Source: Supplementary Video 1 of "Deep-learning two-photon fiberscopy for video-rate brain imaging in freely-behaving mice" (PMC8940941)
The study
The authors build a miniature fibre-optic two-photon probe to image neurons in the mouse brain, and test whether neural networks can process images taken at higher speed. The first network, DNN-1, is a denoiser trained on fixed, GFP-immunostained brain slices, using single frames paired with 10-frame averages.

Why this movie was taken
It tests DNN-1 on living brain. Awake, head-fixed mice (Camk2-cre, injected with AAV-flex-GCaMP6m) are imaged in motor cortex through a cranial window. Neurons express the calcium sensor GCaMP6m (brighter when calcium rises). Left: raw recording, in a circular field. Right: the DNN-1 output for the same recording. Colour is not a second marker; it appears to code intensity, dark blue (low) to yellow (high), but no colour bar is given. Acquired at about 3.3 frames per second, played at 10x speed. Scale bar 20 µm. The first and last frames show different fields of view; a clock is printed in the first but not the last.

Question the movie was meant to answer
How do the DNN-1 images compare with the raw images in background, visible neuronal structures and brightness changes over time?

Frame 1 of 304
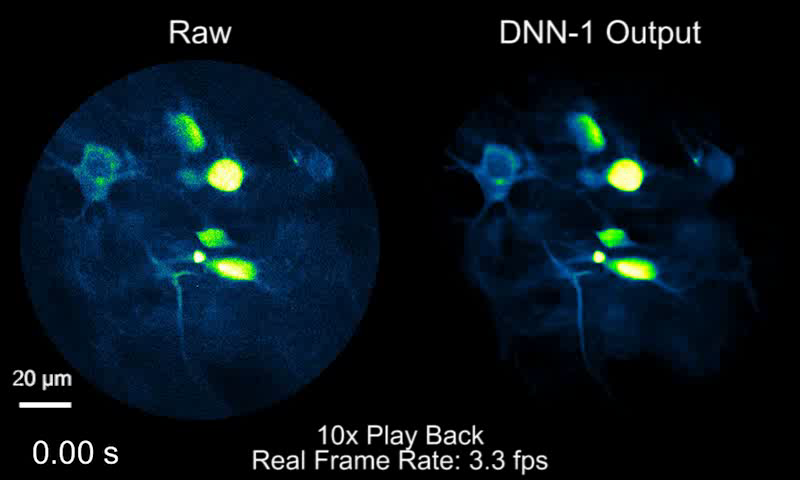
These are excitatory neurons in the motor cortex of an awake mouse, since Camk2-cre largely restricts GCaMP6m to that class. When such a neuron fires, voltage-gated channels admit calcium, which binds the sensor's calmodulin domain and brightens it; as pumps and exchangers clear the calcium, the signal fades, typically over a second or so. With the related sensors GCaMP6s and GCaMP6f, most isolated single spikes go undetected in population imaging (PMC8060029), so what we see here is probably mostly bursts.

At time zero the cells differ widely. One multipolar soma is comparatively dim, with a brighter cytoplasmic rim around a darker nucleus, as expected of a sensor kept out of the nucleus. Several dendrites leaving it are lit too, so its calcium is probably already somewhat raised. A round soma about 13 µm across and an elongated one below it are far brighter and look filled. They may be active, but heavy expression with sensor in the nucleus could look the same, and one frame cannot decide. The small bright spot beside the elongated cell is possibly a dendrite in cross-section.

DNN-1 retains these somata and a thin branching process, probably a dendrite, while removing much of the raw haze. Having learned from fixed tissue, it must now show that it also preserves living cells' calcium changes.

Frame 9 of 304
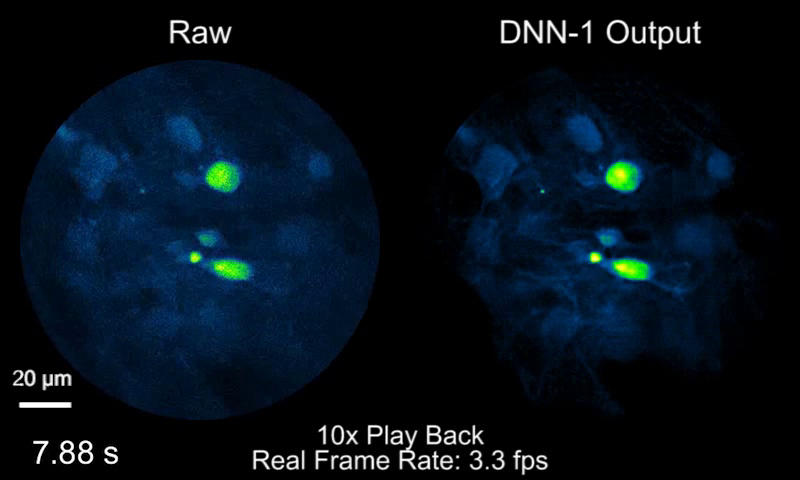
The neurons are changing activity cell by cell, on top of a general dimming. The multipolar neuron brightens by 0.91 s, probably after a burst that let calcium in, then fades over the next few seconds to below its starting level, so it was already partly active at time zero. Near 4 s a soma at the field edge beside it and the small soma on the opposite side brighten, then dim, while the oval soma above the round one fades steadily. Such staggered timing argues for separate calcium transients.

The two brightest somata also decline slowly but stay brightest, as calcium clearance in heavily expressing cells might allow. The small spot beside the elongated cell falls in step with it, which favours a thick dendrite of that same cell. The branching process and the multipolar cell's nuclear outline are lost too. Fading calcium could remove that contrast, and the tissue also slides about 1 µm sideways, so a small focus change may contribute.

DNN-1 follows these changes seen in the raw recording. Its faint late filaments are barely visible there, so they could be real neurites or network artefacts.

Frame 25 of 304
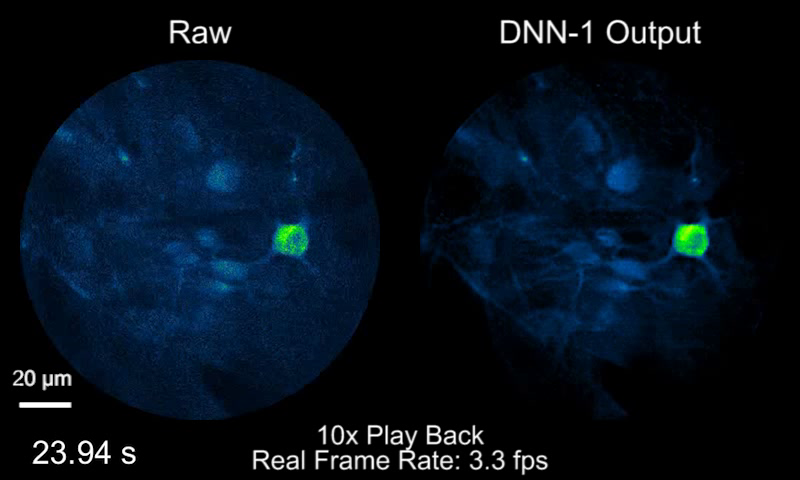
Neighbouring neurons are now taking turns being active. At 10.00 s the central oval cell beside the elongated one becomes very bright, with two bright lobes around a darker gap, probably cytoplasm around a nucleus, and a process lit from its pole. A small soma about 11 µm away joins it at 10.91 s. One lobe lies over the spot I saw earlier, but that spot had been fading with the elongated cell while the oval cell was dark, so it more likely belongs to the elongated cell. The central cells fade by about 19 s.

A round soma to one side flares at 11.82 s, dims, then flares again about as strongly at 23.94 s with dendrites visible, probably because spikes spread back into them and opened calcium channels. Between these, by 20.00 s, a small spindle-shaped soma fires with processes lit at both ends.

The round and elongated somata bright from the start fade almost to their neighbours' level but keep their outlines, so their early brightness was probably largely calcium. Fading over more than ten seconds outlasts GCaMP6m's own decay, suggesting tapering firing or slow clearance.

DNN-1 preserves both rises and falls; the active cell's dendrites also appear in the raw recording, so at least those are real.

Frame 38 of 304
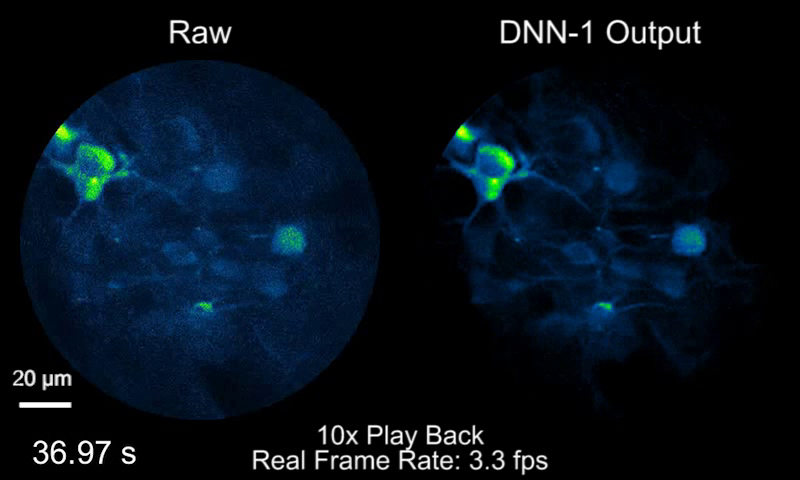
The neurons keep firing in short, staggered episodes. As the round, flaring cell fades after 23.94 s, the central oval cell lights again with its process at 25.76 s, then a soma below the flaring cell at 27.88 s. This one shows a dark nucleus and a bright crescent of cytoplasm; the crescent outlasts the rest, perhaps because sensor-rich cytoplasm is thicker there, or because another cell abuts it. The round cell fires its strongest burst so far at 30.91 s and is fading at 36.97 s, so it bursts repeatedly.

The opening multipolar neuron, dim at 34.85 s, rises at 35.76 s and by 36.97 s is lit through soma and dendrites around a dark nucleus. Its outline returns with calcium, which weakens a focus shift as the reason for its earlier loss. Its edge neighbour bursts separately at 28.79 s and again at 35.76 s. A short neurite segment beside it peaks at 31.82 s while its soma is dim, so this is either another cell's neurite or local dendritic calcium.

These events appear in both versions; DNN-1 shows the dendrites more clearly.

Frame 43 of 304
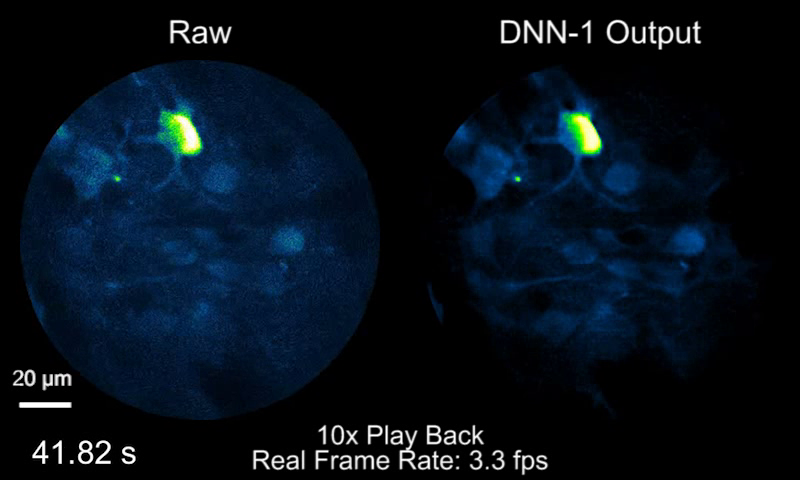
Activity passes from the multipolar neuron to the upper oval neuron about 40 µm away, though this timing alone does not show that one drives the other. As the multipolar cell's burst ends, its dendrites fade most by 37.88 s, while its cytoplasmic rim lingers until about 40 s. Thin dendrites have more membrane per volume, so their pumps probably clear calcium sooner. Its nuclear outline then blurs again, as expected if that contrast depends on calcium.

The upper oval neuron, a faint crescent until 38.79 s, is intensely bright at 40.00 s, with one lateral and one forked process lit. It stays bright through 41.82 s, suggesting sustained firing or a near-saturated sensor. One side of its body is far brighter, the same flank as at time zero, perhaps cytoplasm beside an off-centre nucleus, or a second, abutting cell.

A tiny spot flashes beside the now-dim multipolar soma at 41.82 s, possibly local calcium in a spine, bouton or crossing neurite. It and the forked process also appear in the raw recording, so DNN-1 did not invent them.

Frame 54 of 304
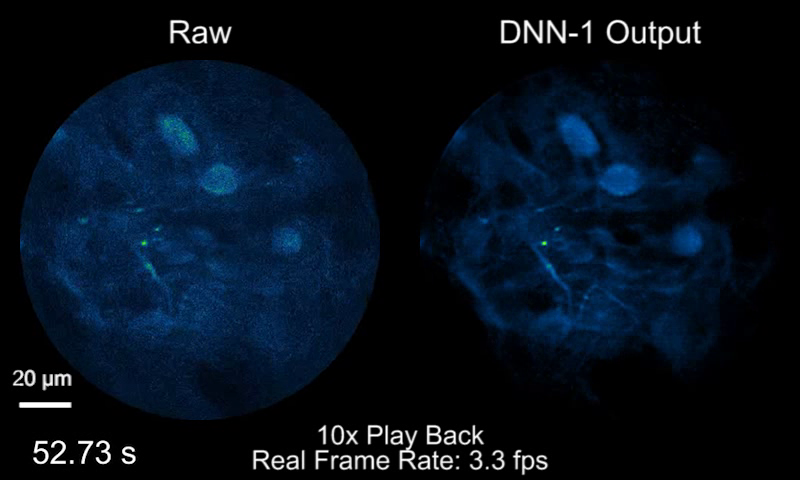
The neurons now show both brief bursts and a slower recovery. The repeat-bursting round soma flares with its dendrites at 43.94 s and loses most of its signal within about four seconds. Two large somata then light together near 47.88 s, each with a thick process, perhaps its main dendrite, and fade by 52.73 s; shared input could explain the pairing, but one coincidence does not show it.

The upper oval neuron takes over ten seconds to dim. Its decline pauses between 43.94 and 45.76 s, in both versions, so continued firing probably prolongs it. Its forked process vanishes by about 48 s and its one-sided glow evens out into a filled oval. Sensor in the nucleus could produce that, and so could an abutting cell; this fade does not separate them.

From 43.94 s, tiny spots flash at changing sites and neurite segments light without a comparably bright soma. They are probably spines, boutons or crossing neurites, some from cells outside this plane. The brightest also appear in the raw recording; DNN-1's faintest branches at 52.73 s remain less certain.

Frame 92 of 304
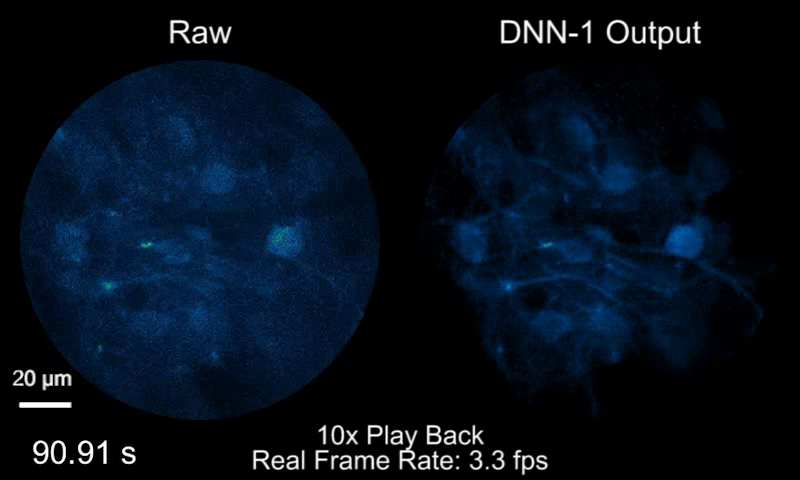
Activity keeps moving from neuron to neuron, with most bursts over within about seven seconds. The round soma that was brightest at the start fires strongly at 53.94 s, with dendrites lit on two sides and a small adjoining body raised. One side of it is brighter at first; by 58.79 s it fills evenly, suggesting that some sensor has entered its nucleus. The spindle cell fires at 57.88 s with processes lit at both ends, then a ringed soma at 60.91 s and the small central soma at 63.94 s, with two processes.

Several cells fire again. The upper oval neuron bursts at 70.00 and 75.76 s, both times brightest along one flank, so thicker cytoplasm or an abutting cell remains possible. The spindle cell bursts at 72.73 s more strongly than before and is only a fading tail by 77.88 s. After a patchy edge soma at 84.85 s, the repeat-bursting soma flares with its dendrites at 86.97 s and is decaying at 90.91 s.

A long, bent neurite, lit from about 75 to 79 s without an obvious parent soma, is present in the raw recording. The process DNN-1 draws from the decaying soma at 90.91 s is only faint in the raw.

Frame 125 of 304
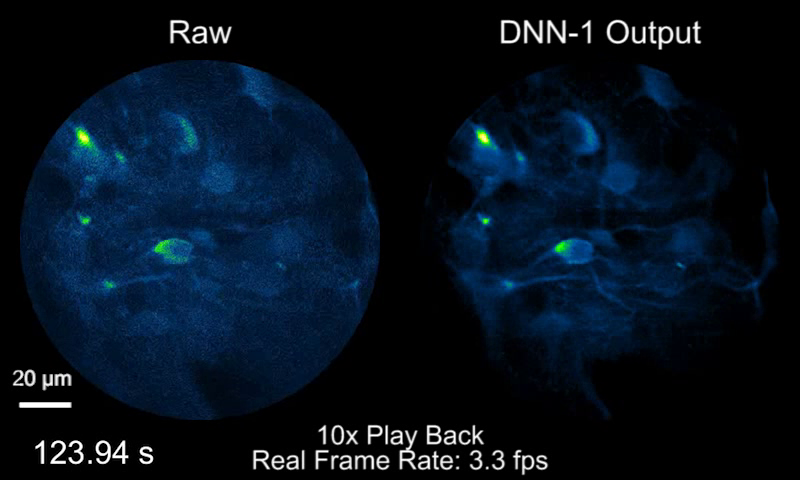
The neurons pass through a short lull between two rounds of staggered activity. The repeat-bursting round soma flares at 92.73 s and the small central soma follows at 93.94 s with several processes; both fade over the next few seconds. A long oblique neurite, with a curved segment beside the central soma, lights at 100.91 and 101.82 s while that soma is dim; the soma itself fires at 102.73 s with the curved segment still lit. The neurite may cross from another cell, or its calcium may rise before the soma's. At 107.88 s almost every cell is near baseline, as expected once calcium is cleared and few neurons are bursting.

Activity then returns. The central oval cell fires at 114.85 s, brightest where a process leaves its pole, its neighbour about 11 µm away fires at 117.88 s, and the oval cell lights again at 123.94 s. The short neurite segment beside the multipolar soma, which first flashed near 32 s, lights near 110 and again near 118 s. As it dims, a second compact body about 15 µm away lights by 123.94 s; it could be a dendrite base or small soma.

The upper oval soma brightens along one flank again, which favours a fixed cause such as a cytoplasmic crescent beside the nucleus, though an abutting cell remains possible. DNN-1 preserves both the lull and these handovers.

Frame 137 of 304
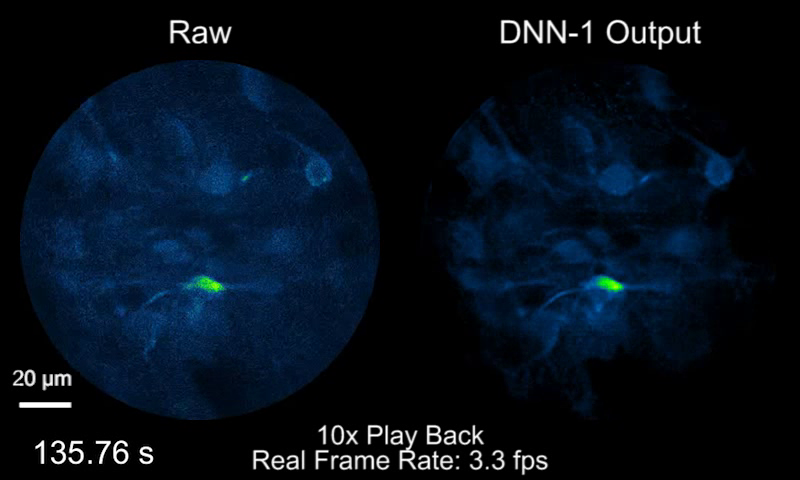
The neurons pass activity through another quiet spell to a new cell. The multipolar neuron bursts at 124.85 s with dendrites lit, its soma bright in patches, then fades sharply by 127.88 s. The second compact body, which lit about a second earlier, lies over its upper end, so it was probably part of this cell, perhaps a dendrite base. The central oval cell's bright pole fades more slowly, leaving an evenly filled oval by 130.00 s.

Somata then stay mostly dim while neurites light briefly. Two spots flank the round soma at 130.00 s and are almost gone by 131.82 s, and a nearby segment lights at 133.94 s; the soma itself does not rise. They are probably crossing neurites, though small tissue movements could bring some into focus.

By 135.76 s the spindle cell brightens with several processes, while near the opposite edge a soma with a rim around a darker nucleus has appeared, its process lit. Both appear in the raw recording, so DNN-1 is preserving real activity.

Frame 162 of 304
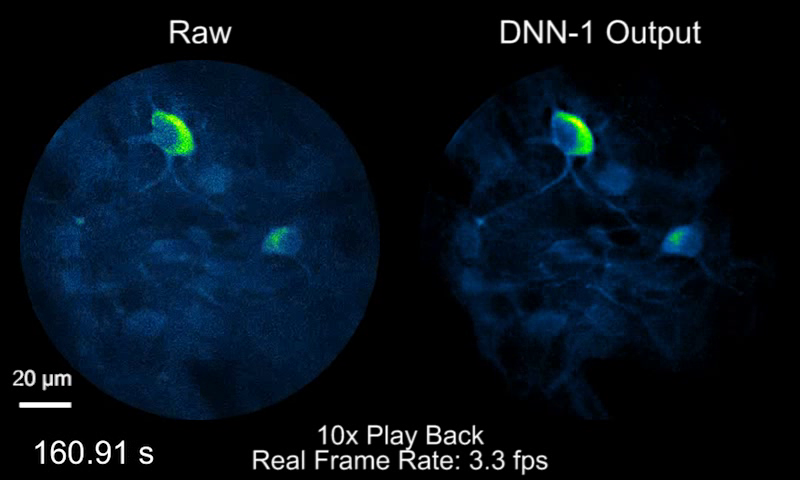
The upper oval neuron fires two clear bursts, at 143.94 s and, more strongly, at 160.91 s, with a weak rise near 151.82 s between them, and these help explain its one-sided glow. The same flank lights beside a darker region enclosed by a thin rim, with dendrites leaving a shared base. This favours a single cell with thick cytoplasm beside an off-centre nucleus, making my abutting-cell alternative less likely. After the first burst its calcium falls sharply within four seconds and the dendrites fade from view.

A spot about 50 µm away lights with both clear bursts, so it may be part of this neuron's dendrite. It is brighter in the weaker somatic burst, however, and has flashed while this cell was quiet, as near 104 s, so a crossing neurite remains possible. The raw recording shows the spot and proximal dendrites, but DNN-1's link between them at 160.91 s is clearer than the raw supports.

The spindle cell peaks at 136.97 s and dims by 143.94 s as a bead and its neurite light, outlasting the first burst. An edge soma fires with a one-sided cap at 154.85 s, and the repeat-bursting round soma brightens patchily at 160.00 s, just before the oval cell.

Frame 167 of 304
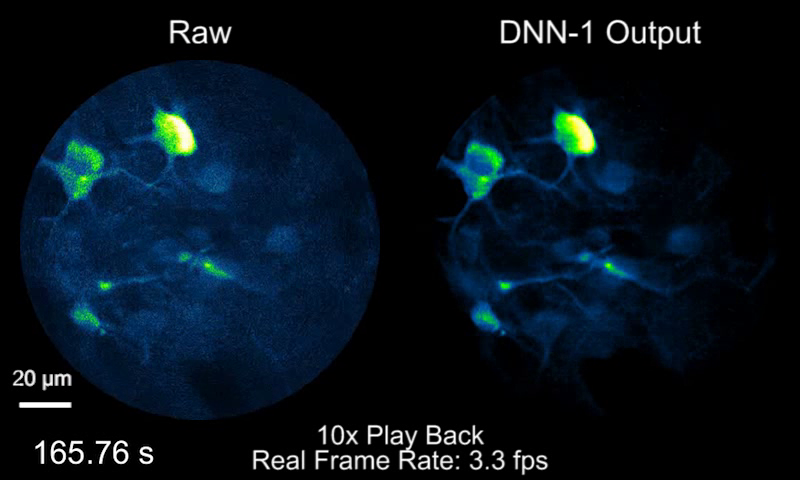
The upper oval neuron starts another burst before its calcium has cleared. It dims until 163.94 s, then by 164.85 s is brighter than in the two preceding bursts, probably because new spikes add calcium to what remains. Its formerly darker side now brightens too while the same flank stays brightest, which fits one cell with unevenly distributed sensor. The spot about 50 µm away does not visibly return in this stronger burst, which weakens its assignment to this neuron; a focus change could also hide it.

A small soma near the opposite edge peaks at 164.85 s. At 163.94 s the elongated cell, little active since the start, lights along a tapered band within its outline, together with the spot beside it. The two also shone and faded together in the opening seconds, so the spot is probably this cell's dendrite, and the band its thicker cytoplasm or dendrite base. By 165.76 s the multipolar neuron, about 40 µm from the oval cell, lights from soma to dendrites within about a second, its nucleus still darker. A distant bead joined by a thin neurite peaks as the elongated cell fades, suggesting a separate source. The raw recording shows all of these.

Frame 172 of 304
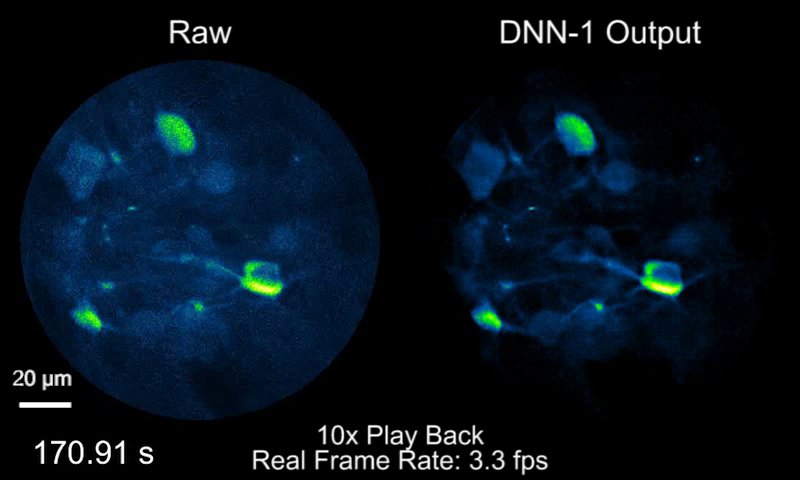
The crescent cell, last seen firing near 28 s, bursts strongly while two earlier bursts end. Barely detectable at 168.79 s, it is intensely bright by 170.00 s and slightly brighter at 170.91 s, so calcium rose within about a second, probably as a rapid spike train opened its channels. Sensor-rich cytoplasm again forms a thick crescent and thin rim around a darker nucleus; the repeat favours a fixed feature of one cell.

One dendrite runs across the elongated cell that fired at 163.94 s. The crescent cell itself was silent then, so overlap of two cells explains the shared path better than a dendrite active before its soma. A bead lights about 28 µm away along another process at 170.91 s.

The multipolar neuron's calcium falls within about three seconds, and its nuclear outline fades too. The oval cell clears more slowly and becomes more evenly filled, perhaps because some sensor in its nucleus responds later than the cytoplasm. Meanwhile, the small edge soma bursts again, more strongly than at 164.85 s, and another soma shows only a brief, weak ring at 167.88 s. All these somatic changes are visible in the raw recording, including the weak ring.

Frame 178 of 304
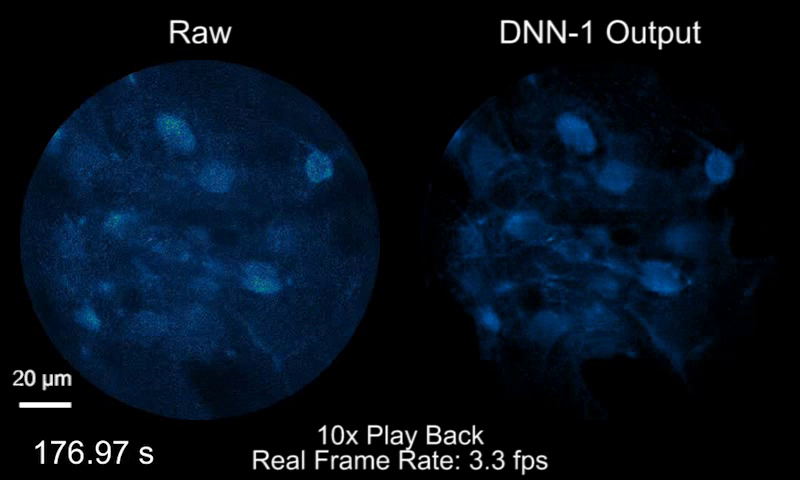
The neurons are ending the burst round, with two more cells firing as the others clear calcium. By 171.82 s a neuron between the crescent cell and the multipolar cell lights with several dendrites. Its signal is strongest in a spot about 5 µm wide on the soma's upper side that outlasts most of the dendrites, fading by 174.85 s. This is probably thicker, sensor-rich cytoplasm at a dendrite base, though an abutting process could look the same.

The crescent cell takes about five seconds to dim. Its thin rim blends with the nuclear region first and the crescent goes last, leaving an even body, as the oval cell did. The oval and small edge somata fade alongside it, without new bursts.

At 175.76 s a round soma near the opposite edge appears as a ring around a darker nucleus with a process lit, and is still raised at 176.97 s. A branched neurite at 173.94 s and a long oblique one at 176.97 s are faintly visible in the raw recording; DNN-1's finest central streaks are not clearly supported.

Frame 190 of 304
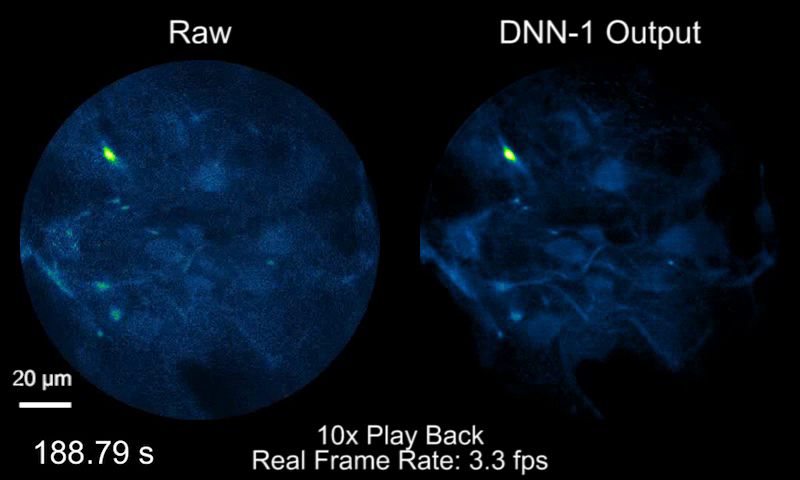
Activity shifts from cell bodies to neurites. At 177.88 s two somata burst together, one near the field edge with a one-sided cytoplasmic crescent, the other a large oval cell with its main process lit, one of the pair that fired near 47.88 s. Both have dimmed markedly by 180.91 s, faster than the crescent cell, probably because they fired fewer spikes. The ringed soma fades too.

Somata then stay quiet while neurites light in turn: a short segment beside the round soma at 181.82 s, a round spot 3 to 4 µm across that peaks at 183.94 s, a branched process at the field edge with several beads at 186.97 s, and a tapered spot with thin processes at 188.79 s. The round spot is probably a thick dendrite in cross-section, perhaps from a deeper pyramidal cell. The tapered one is the neurite segment beside the multipolar soma that has flashed several times before, again without that soma.

Several dim neurites also appear as the upper oval soma loses its outline. The tissue slips about 1.6 µm sideways near 188 s, so a focus shift probably contributes. The raw recording confirms the bright events, but only part of DNN-1's long central neurites.

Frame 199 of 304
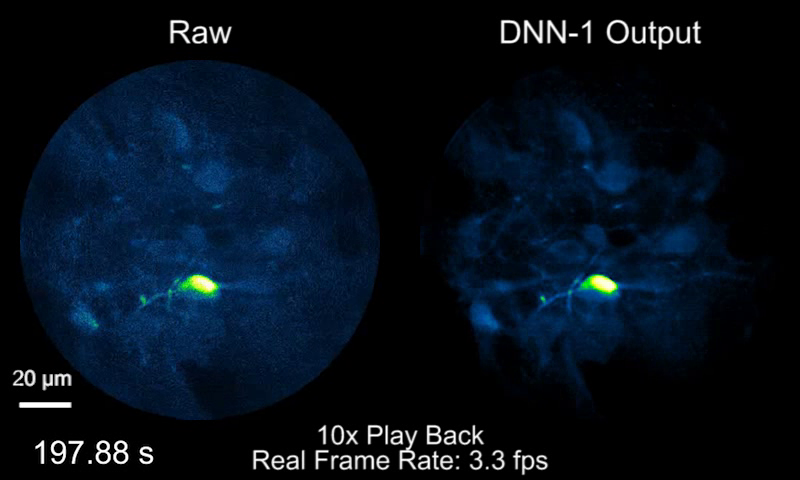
The spindle cell fires two bursts about seven seconds apart as the neurite activity subsides. Inconspicuous at 190.00 s, its soma is intensely bright at 190.91 s, dims steadily until 195.76 s, then rises again by 196.97 s and peaks at 197.88 s, probably as a new spike train reopens its calcium channels. A branching process lights with both peaks, so it is probably this cell's dendrite; its beads at 197.88 s could be varicosities or spines. The signal sits to one side of a dimmer body, again suggesting cytoplasm beside an off-centre nucleus.

The curved neurite next to the soma brightens at 193.94 s, between the peaks, while a bead about 50 µm away is also lit. They probably belong to other cells, though a focus shift could contribute.

The tapered segment beside the multipolar soma collapses to a thin process by 191.82 s, as expected of a dendrite. One nearby soma brightens weakly at 191.82 s, another at 197.88 s. The raw recording shows both bursts, the beaded dendrite and the curved neurite, so DNN-1 preserves their timing.

